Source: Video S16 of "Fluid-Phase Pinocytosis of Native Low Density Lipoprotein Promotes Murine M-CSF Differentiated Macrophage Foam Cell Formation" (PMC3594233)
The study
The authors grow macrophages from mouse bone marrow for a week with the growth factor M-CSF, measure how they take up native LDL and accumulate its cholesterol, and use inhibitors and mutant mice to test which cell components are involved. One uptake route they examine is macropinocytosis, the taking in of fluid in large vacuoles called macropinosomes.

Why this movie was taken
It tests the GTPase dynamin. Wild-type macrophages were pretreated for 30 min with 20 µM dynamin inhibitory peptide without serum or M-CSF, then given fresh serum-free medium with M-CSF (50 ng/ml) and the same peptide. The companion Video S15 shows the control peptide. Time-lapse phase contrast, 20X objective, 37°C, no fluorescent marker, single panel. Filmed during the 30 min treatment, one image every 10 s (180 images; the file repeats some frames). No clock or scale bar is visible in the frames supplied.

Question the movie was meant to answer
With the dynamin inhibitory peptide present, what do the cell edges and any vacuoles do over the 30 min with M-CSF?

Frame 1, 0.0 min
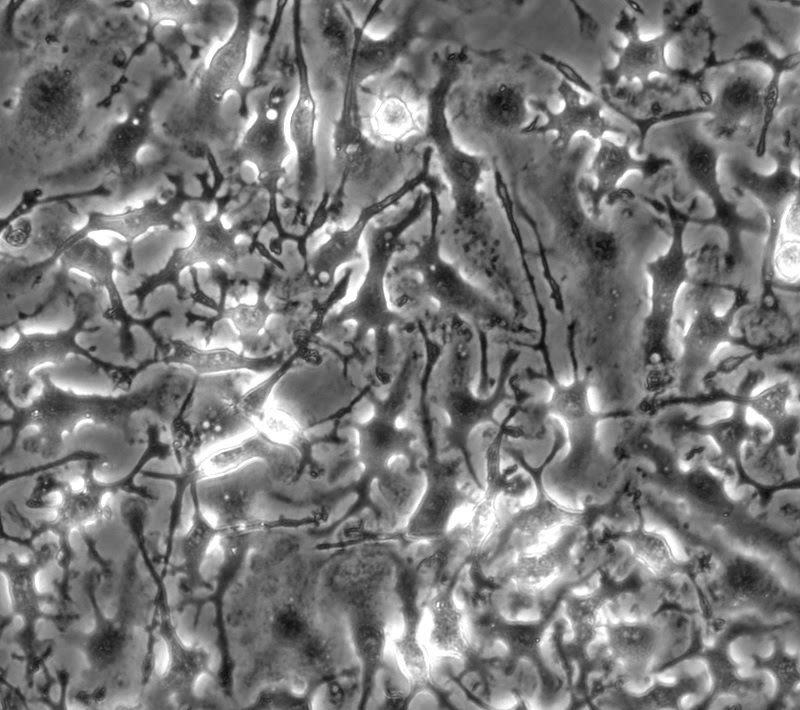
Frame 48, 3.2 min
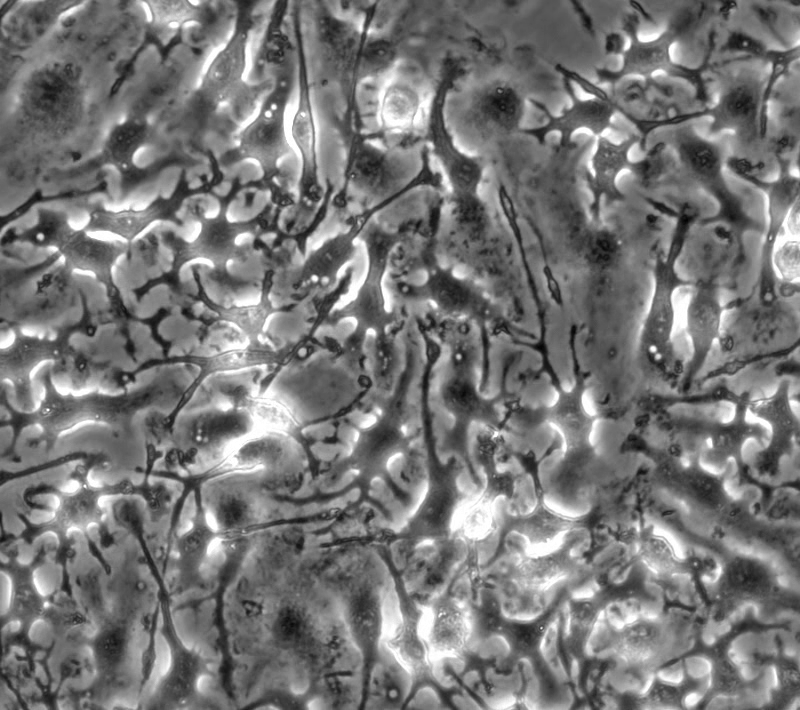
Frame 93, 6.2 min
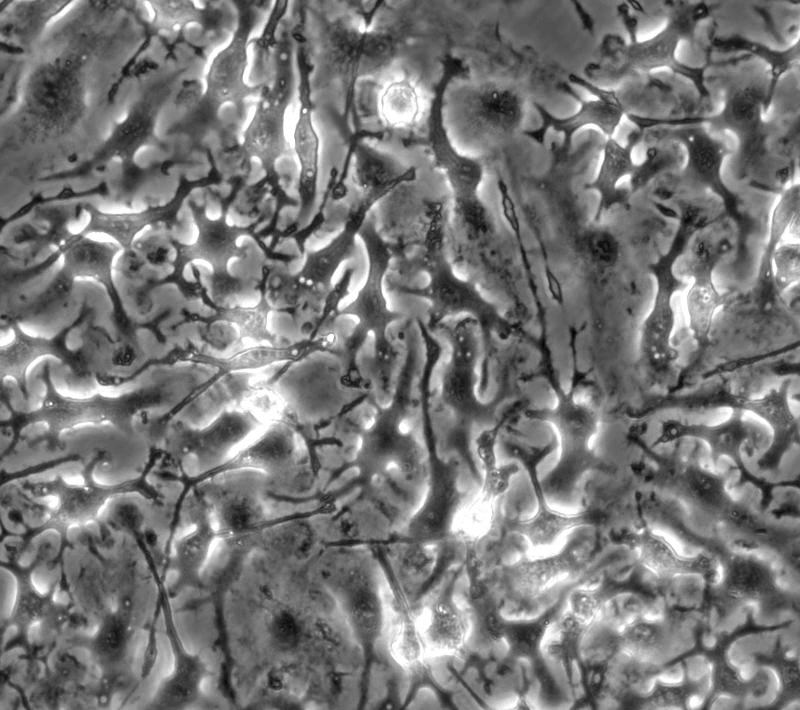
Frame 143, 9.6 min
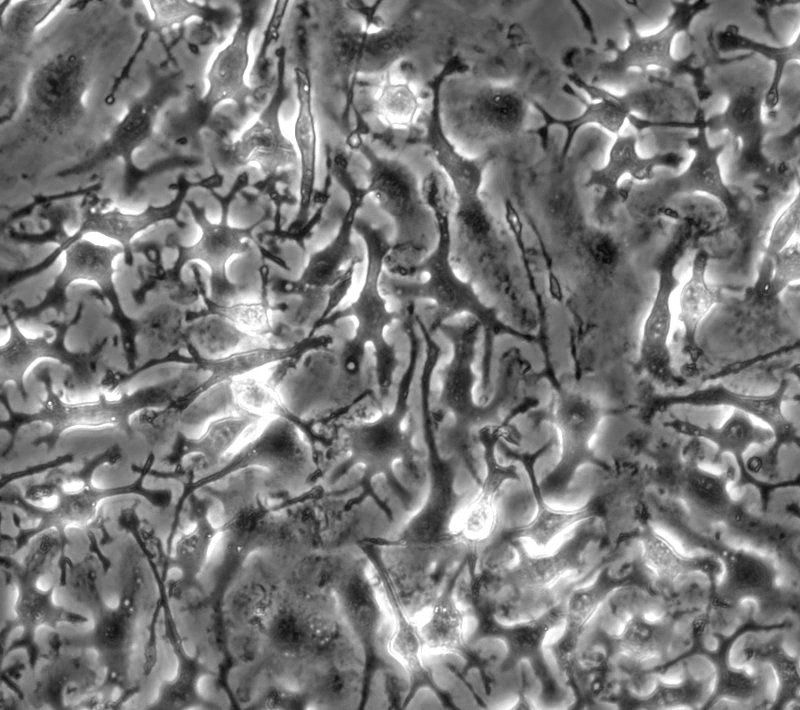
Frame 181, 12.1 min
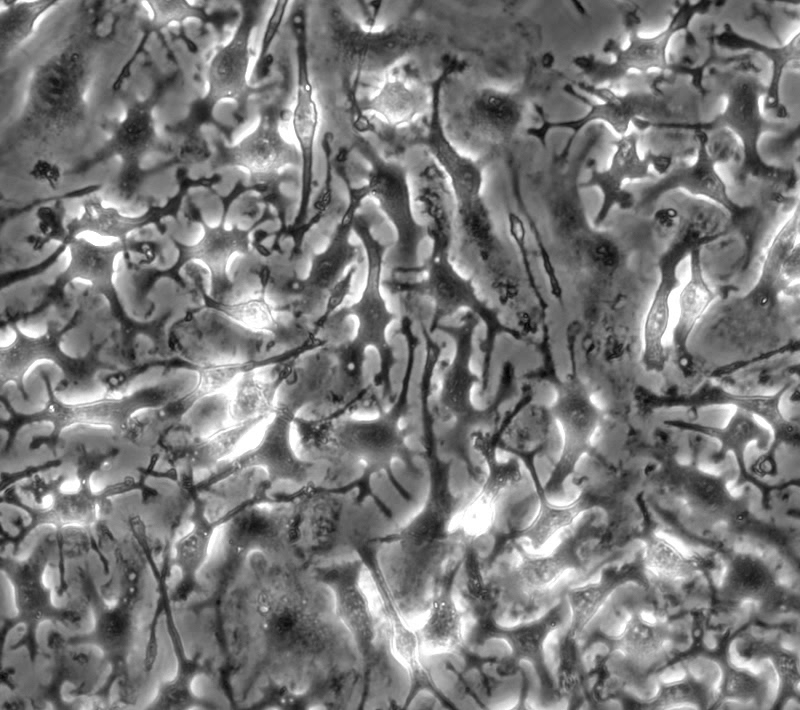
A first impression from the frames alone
A vacuole probably completes within the first 3 to 4 minutes, much earlier than the bouts listed in the summary. Seen: dark folds gather at this junction at about 0.8 to 1.7 min, a ring is present by 2.6 min, a round bright-centred dark-rimmed body sits there from 3.2 to 4.2 min, and only smaller spots remain by about 5 to 6 min. The order fold, ring, bright disc, shrinkage matches the later events judged to be macropinosomes. The summary places bouts from about 12 min. Inference: closure competence may already exist at or just after M-CSF addition, so the first response could be fast and the 12 min start would be a sampling effect. The body could also be an open cup, or a swelling where two processes overlap.

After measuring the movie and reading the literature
An early macropinosome forms despite the dynamin peptide
In the first three minutes of filming, a ruffling cell arm forms a vacuole that rounds up, travels with the arm and shrinks over about five minutes, but similar vacuoles are present in the first frame and a few form even without the growth factor M-CSF, so it does not show how fast M-CSF acts.

Three tests could not be run on this movie: a fluid tracer to prove sealing, a known time of M-CSF addition, and a check that the peptide entered the cells. One test came out partly against the M-CSF reading: without M-CSF (S4), all three large lasting discs look like real fold-to-disc events, one at about 4-5 min.

The reported event is real. At the tip of the spindle cell's right arm, moving folds form a ring by 1.7-1.8 min. Two or three bright compartments appear inside by 2.0 min, join by about 2.5 min, and a single dark-rimmed disc stands clear by 2.7-3.2 min. Its rim is found at 48 of 48 angles in each image to 8.0 min, while its diameter falls from 9 to 5 px; it moves with the arm and does not reopen before it is lost. It lasts about two minutes longer than the reader stated. Frame repeats and drift do not explain it. An ordinary macropinosome is the best explanation, at about 85%; sealing is inferred.

It is not unique. Of 24 large detector tracks starting by 5.7 min in this movie, 5 show a clear fold-to-disc sequence, including this one and one still earlier; 3 others are already discs in the first image. That is enough to reject a start near 12 min. The same sequence is seen early with control peptide and vehicle. It was not convincing among 16 early tracks with GW2580.

The inference of a fast first response to M-CSF is not supported. Vacuoles are present in frame 1 here, with control peptide and with vehicle, although the paper says withdrawal clears them, and no filming delay is given. File time zero need not be stimulation time zero, and some activity occurs without M-CSF.

The biology is known. In mouse bone marrow macrophages, analysed ruffles close within 60 s and macropinosomes are scored 5 min after M-CSF (PMC4310286). RAW264 cells form one by 240 s after circular ruffling begins and do so at a lower rate unstimulated (PMC2726762).

The paper reports that the peptide lowers macropinosome number, with no count (Table 3). Five residual events in one movie fit partial inhibition; they cannot show whether closure tolerates the peptide, because detector totals are impure and cell density differs between S15 and S16. Counting tracer-filled vacuoles per cell at matched density, with timed M-CSF and a no-M-CSF arm, would decide.

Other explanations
1. Open cup or fold (about 9%): bright pockets at the same tip at 5.2-7.0 min change shape and vanish; this body keeps a complete rim for about 5 min and does not reopen, but phase contrast cannot prove a seal.
2. Swelling or gap where processes overlap (about 5%): such gaps do fool the detector (tracks 12, 14, 23); against, this body arises from folds, joins compartments and travels with one arm.
3. Bead or debris (about 1%): it arises de novo and shrinks.
4. Existing vesicles contribute: small bright spots lie along the arm at 1.7-2.0 min and one may have joined. Not excluded as part of the volume.
5. Basal, M-CSF-independent macropinosome: not excluded, because 1 early and 2 late examples occur in S4.
6. Peptide inactive or not entering this cell: not excluded.
7. Repeats, drift: rejected.

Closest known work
Nearest: PMC4310286 (passages opened): bone marrow macrophages given M-CSF after starvation; the same fold-to-vacuole order; events analysed had ruffle closure within 60 s; dextran macropinosomes scored after 5 min. Differs: no dynamin inhibitor in the passages read.
PMC2726762 (passages opened): RAW264 cells with M-CSF; a macropinosome formed by 240 s after circular ruffling begins, and lower activity also in unstimulated cells, as in S4 here.
PMC8355319 (passages opened): imaging restarted 1 min after CSF-1; circular ruffles, with PI3K needed for sealing.
PMC9203271 (abstract opening only): macropinosome shrinkage in macrophages.
PMC3594233 (source): reports the peptide as inhibitory.
Left as new: only that residual events of normal appearance occur with this peptide, an unquantified detail in the authors' own movie.

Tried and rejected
A loose spot detector gave about 74 hits per image in both S16 and S15 (halos) and was discarded. The stricter one totals large tracks at 90 in S16, 130 in S15, 3 in S4, 40 in S2, 290 in S1 and 16 in S10. Only 5 of 24 early S16 tracks are clear fold-to-disc events, and the S2 tracks viewed are nearly all gaps, nuclear spots or slits. The totals are therefore not vacuole counts, are not corrected for cell number, and cannot compare treatments. The flat rate in S16 (10, 16, 15, 16, 14, 11 per 5 min) is raw detector output; after 6 min it was not checked by eye, so I no longer use it as evidence. Measurements against my reading: all 3 large S4 tracks look genuine although M-CSF is absent, and S4 small-spot detections rise from about 6 to 17-18 per image. My first draft called S4 essentially free of such discs; that was too strong. It also listed tracks 6 and 7 as clear first-image discs; track 7 is a forming ring. Dynasore was first mis-sampled (29 images), then redone with S16's frame index; not checked by eye. Tracker positions after 8.0 min are a halo and were dropped.

